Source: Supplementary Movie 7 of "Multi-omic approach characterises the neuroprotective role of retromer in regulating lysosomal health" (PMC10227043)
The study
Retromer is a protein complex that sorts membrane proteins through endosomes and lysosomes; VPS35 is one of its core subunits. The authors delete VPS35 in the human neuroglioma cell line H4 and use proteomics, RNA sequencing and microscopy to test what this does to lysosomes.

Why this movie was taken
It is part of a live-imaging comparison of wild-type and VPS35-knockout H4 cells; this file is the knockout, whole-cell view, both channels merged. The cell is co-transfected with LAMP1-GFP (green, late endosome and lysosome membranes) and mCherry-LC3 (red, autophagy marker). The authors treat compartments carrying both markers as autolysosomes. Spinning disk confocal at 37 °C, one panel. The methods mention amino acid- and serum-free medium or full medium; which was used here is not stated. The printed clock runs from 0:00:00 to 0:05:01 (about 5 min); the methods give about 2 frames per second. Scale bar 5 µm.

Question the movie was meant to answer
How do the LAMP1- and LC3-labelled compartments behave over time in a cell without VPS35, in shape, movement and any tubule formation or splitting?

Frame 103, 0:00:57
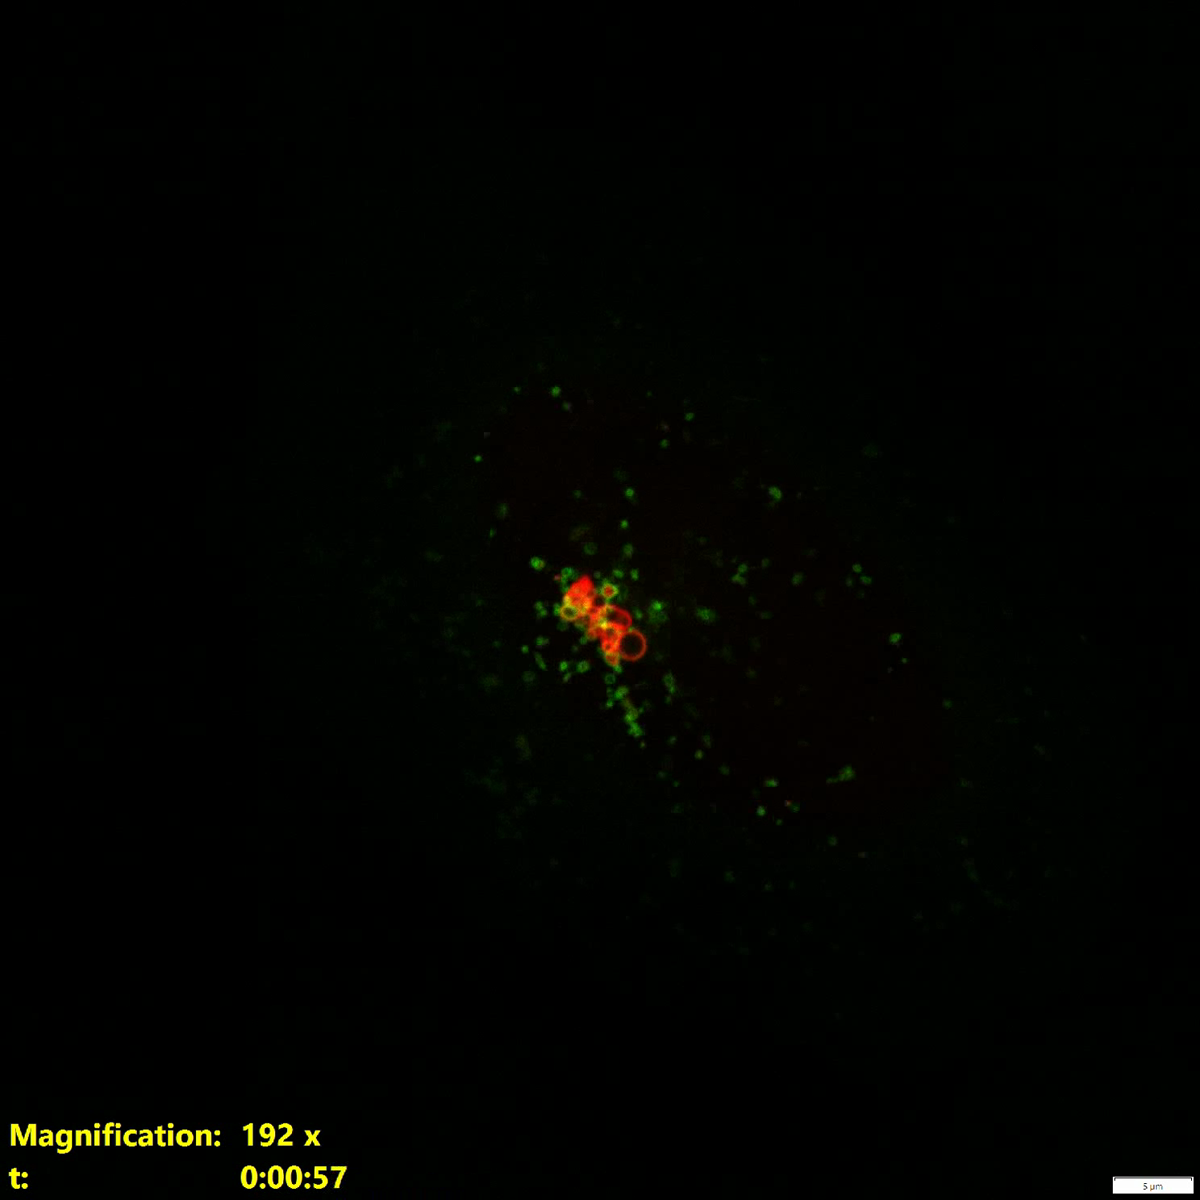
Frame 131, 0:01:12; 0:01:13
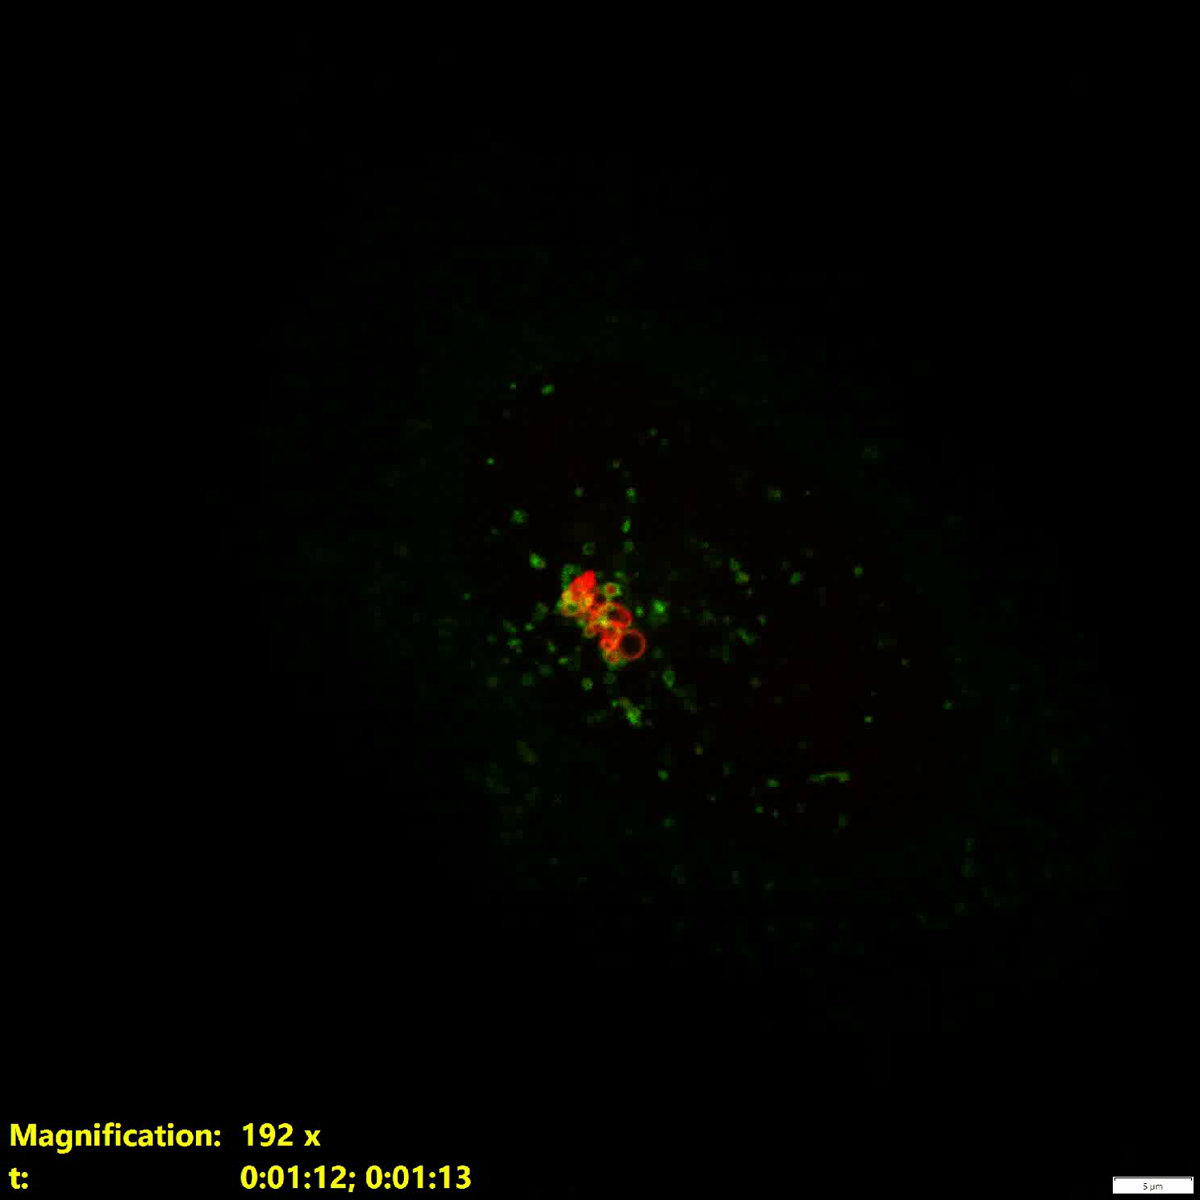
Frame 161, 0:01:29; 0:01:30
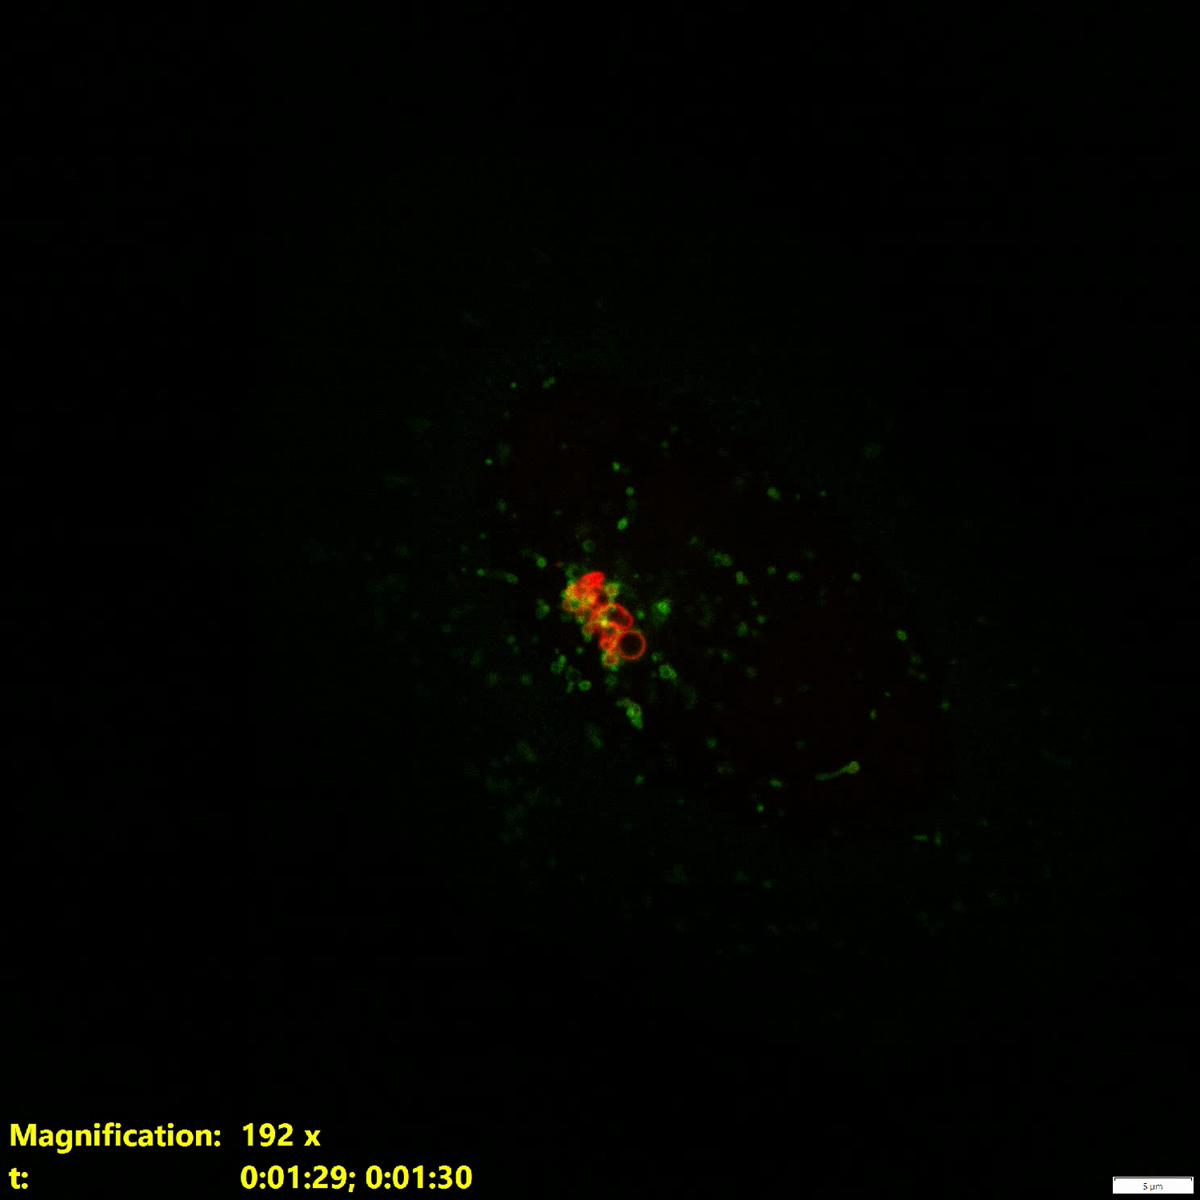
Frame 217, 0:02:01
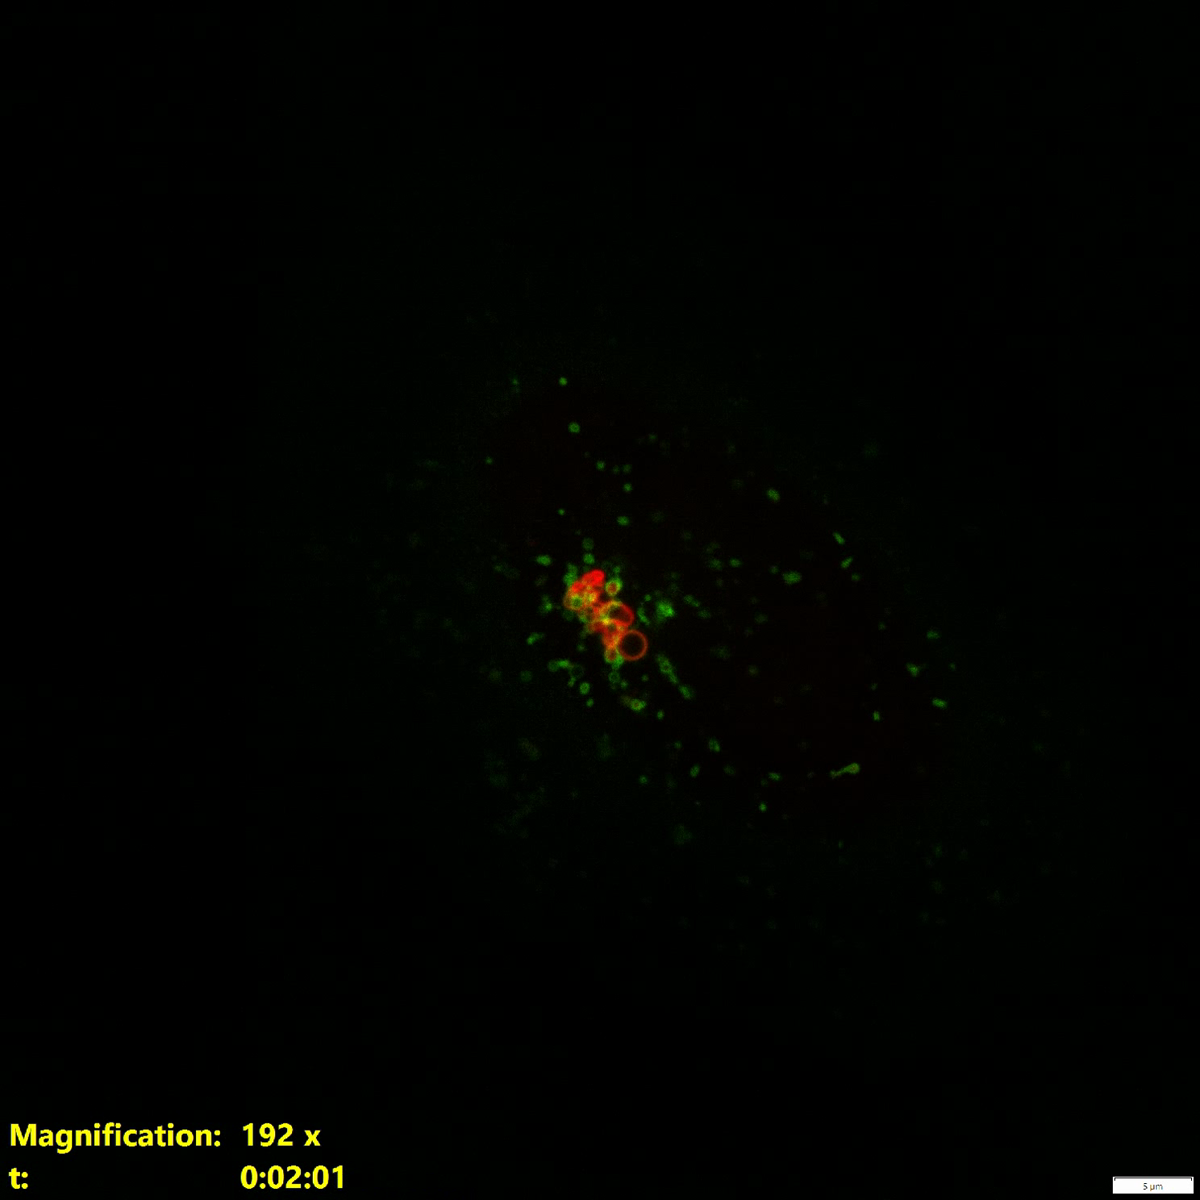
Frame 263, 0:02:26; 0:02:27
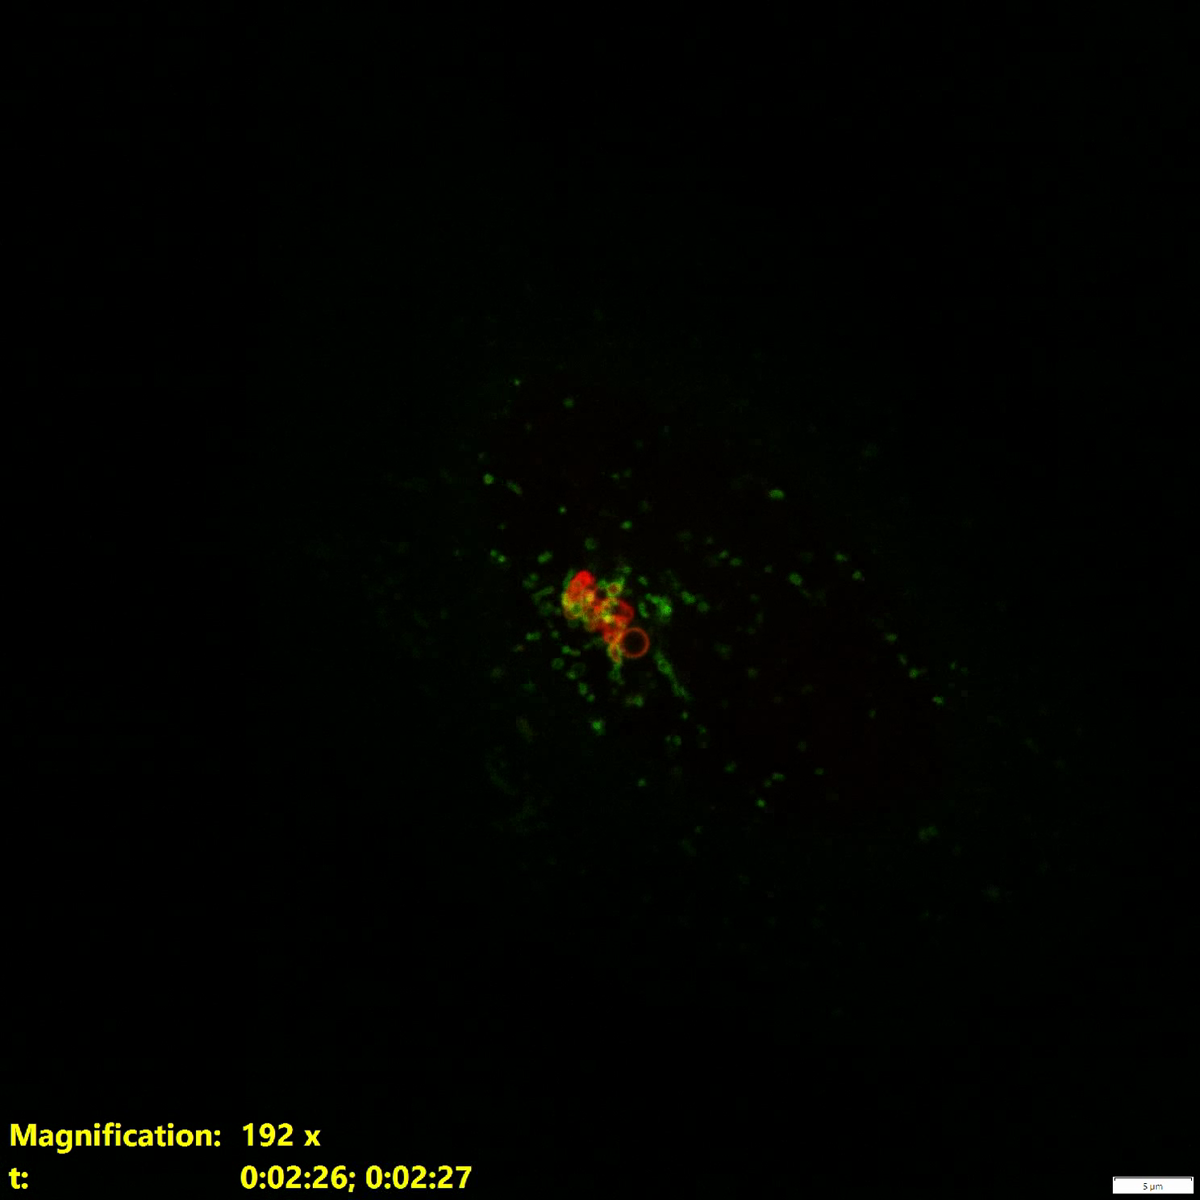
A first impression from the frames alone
An autolysosome without VPS35 withdraws its LAMP1 tubule and sends one out again on the same side, while LC3 stays in the body. Seen: a rounded body with a continuous tail reaches about 2.8 µm by 1:29, is reduced to the body by about 1:45, and has a tail again on the same side by 1:48. An LC3 spot, evident from about 1:27, remains in the body while the tail is nearly LC3-free. Inference: the membrane may keep a marked exit site or a fixed microtubule contact, and may still sort LC3-bearing material away from the tubule without Retromer. The background asks about tubule formation and splitting, but not about repeated, uncut extension. Repeated attempts without scission would fit a defect in stabilising, lengthening or cutting the tubule rather than in starting it. Tilting out of the focal plane could mimic the withdrawal.

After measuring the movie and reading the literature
Lysosome tail shrinks, reappears; normal cell does likewise
In the one filmed cell lacking VPS35, one lysosome-like body seems to lose its membrane tail and show it again on the same side, but the tail may simply have left focus, and the one clearly tubulated body in the paper's filmed normal cell does much the same, so nothing here points to Retromer.

What cannot be settled comes first. There is one plane, no microtubule label, one filmed knockout cell and one followed object in it, so withdrawal versus tilt, cause, and any knockout frequency are untested.

What is seen: a LAMP1 body over the far part of the nucleus bears a tail of about 2.0-2.4 µm (frames 124-165). It shortens to about 1.0 µm by frame 178, with its tip still visible and its brightness rising, which favours real shortening. Against this, the body gains only about 10-30% of the signal that the tail loses, and the total falls 12-20%. Partial tilt is therefore possible from the start.

The bare body lasts only frames 189-192. Then both tail and body lose signal, giving the lowest total of 88 four-frame windows in both encoded files. Dots stay on the tail's path and a tail is back within one or two frames. A tail absorbed into the body should not dim it; a tail swinging out of the plane fits better, and makes its return on the same side unremarkable. Compression keyframes at 181 and 191 disturb the counts and the files disagree at 181-184.

LC3 does concentrate in the body, but the tail is LC3-poor only in part of the sequence. Relative to the body, LC3 per LAMP1 in the tail is about 0.3 at frames 157-165 and 0.7-1.3 at other times; red values are low and not far above the upper range in other LAMP1 spots.

The key comparison is the wild-type movie. There 1 of 1 followed autolysosome goes from about 10 to 1.2 µm, back to about 5 µm on the same side, down again, and out a third time on a turned side. Its tail holds 0.26-0.42 of the body's LC3 per LAMP1 in ten of eleven frames, and about 1.06 in one, overlapping the knockout. So neither the shorten-and-return sequence nor LC3 staying mainly in the body requires loss of Retromer. With one object each, rates cannot be compared.

The source paper already states that knockout tubules are rarer and less often cut; Fig. 7d shows another knockout compartment, and Supplementary Fig. 10 shows one knockout tubule in fixed cells. The nearest paper opened, PMC4585463, describes uncut tubules that spring back with the same two markers after VPS34 inhibition. What remains is one further apparent example in a knockout cell, and an untested hint that its tail is shorter than the wild-type one.

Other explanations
A. Full withdrawal and second extension: 18%. For: progressive shortening f164-178. Against: no body gain at f189-192. Return of about 1 µm in 0.6-1.1 s is fast against the wild-type average of about 3 µm in 26 s, but motors can move at such speed, so this is not decisive.
C. Scission and a new tail: 5%. For: dots on the tail line, total does fall. Against: one dot enters from the left at f187 and a continuous tail reappears over the dots at f193.
D. Compression artefact: 4%. For: keyframe at f191. Against: lowest total in both separately encoded files; bare body already at f189-190.
E. Marked exit site or cycling specific to Retromer loss: 3%. For: same side within 10 degrees. Against: the wild-type object does the same (1 of 1); frequency was not testable with one object per genotype.
Tilt throughout is counted inside the best explanation (30%).

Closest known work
Nearest: PMC4585463 (opened, passages). LAMP1-GFP/mCherry-LC3 live imaging; under VPS34 inhibition a tubule 'persists and springs back after around 300 s, implying that scission of the tubule is disrupted'. Same: markers, uncut retraction, inference. Differs: inhibitor not knockout, long tubules, over 90% LC3-positive, no re-extension on the same side in the passages read. PMC12459091 (opened, passages): JIP4 extends and RILPL1-dynactin retracts lysosomal tubules; differs in LRRK2 damage tubules lacking lysosomal membrane markers. PMC6697732 (opened): defines LAMP1 tubules extending from LAMP1-LC3 bodies. PMC8632344 (opened): tubule number and length, no retraction passage returned. PMC10203878, PMC10002637 (opened): nothing relevant returned. PMC5412567, PMC11188082: search only. Left as new: only that one apparent shorten-and-return sequence occurs in a VPS35 knockout cell.

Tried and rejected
My first reading, that the f164-178 shortening was probably a real withdrawal, was weakened: the body gained only 10-30% of what the tail lost. Wild-type length tracking gave false dips (f71, f141) where the thin tubule fell under threshold; ignored after viewing frames. A nearby spot as focus control varied 550-1400 and was not decisive. Simple bleed-through as the cause of tail red is unlikely (median 0.01), but the 95th percentile of other spots, 0.17, nears the tail value of 0.2. No count of all tubules in the knockout cell was made, so no frequency is claimed.

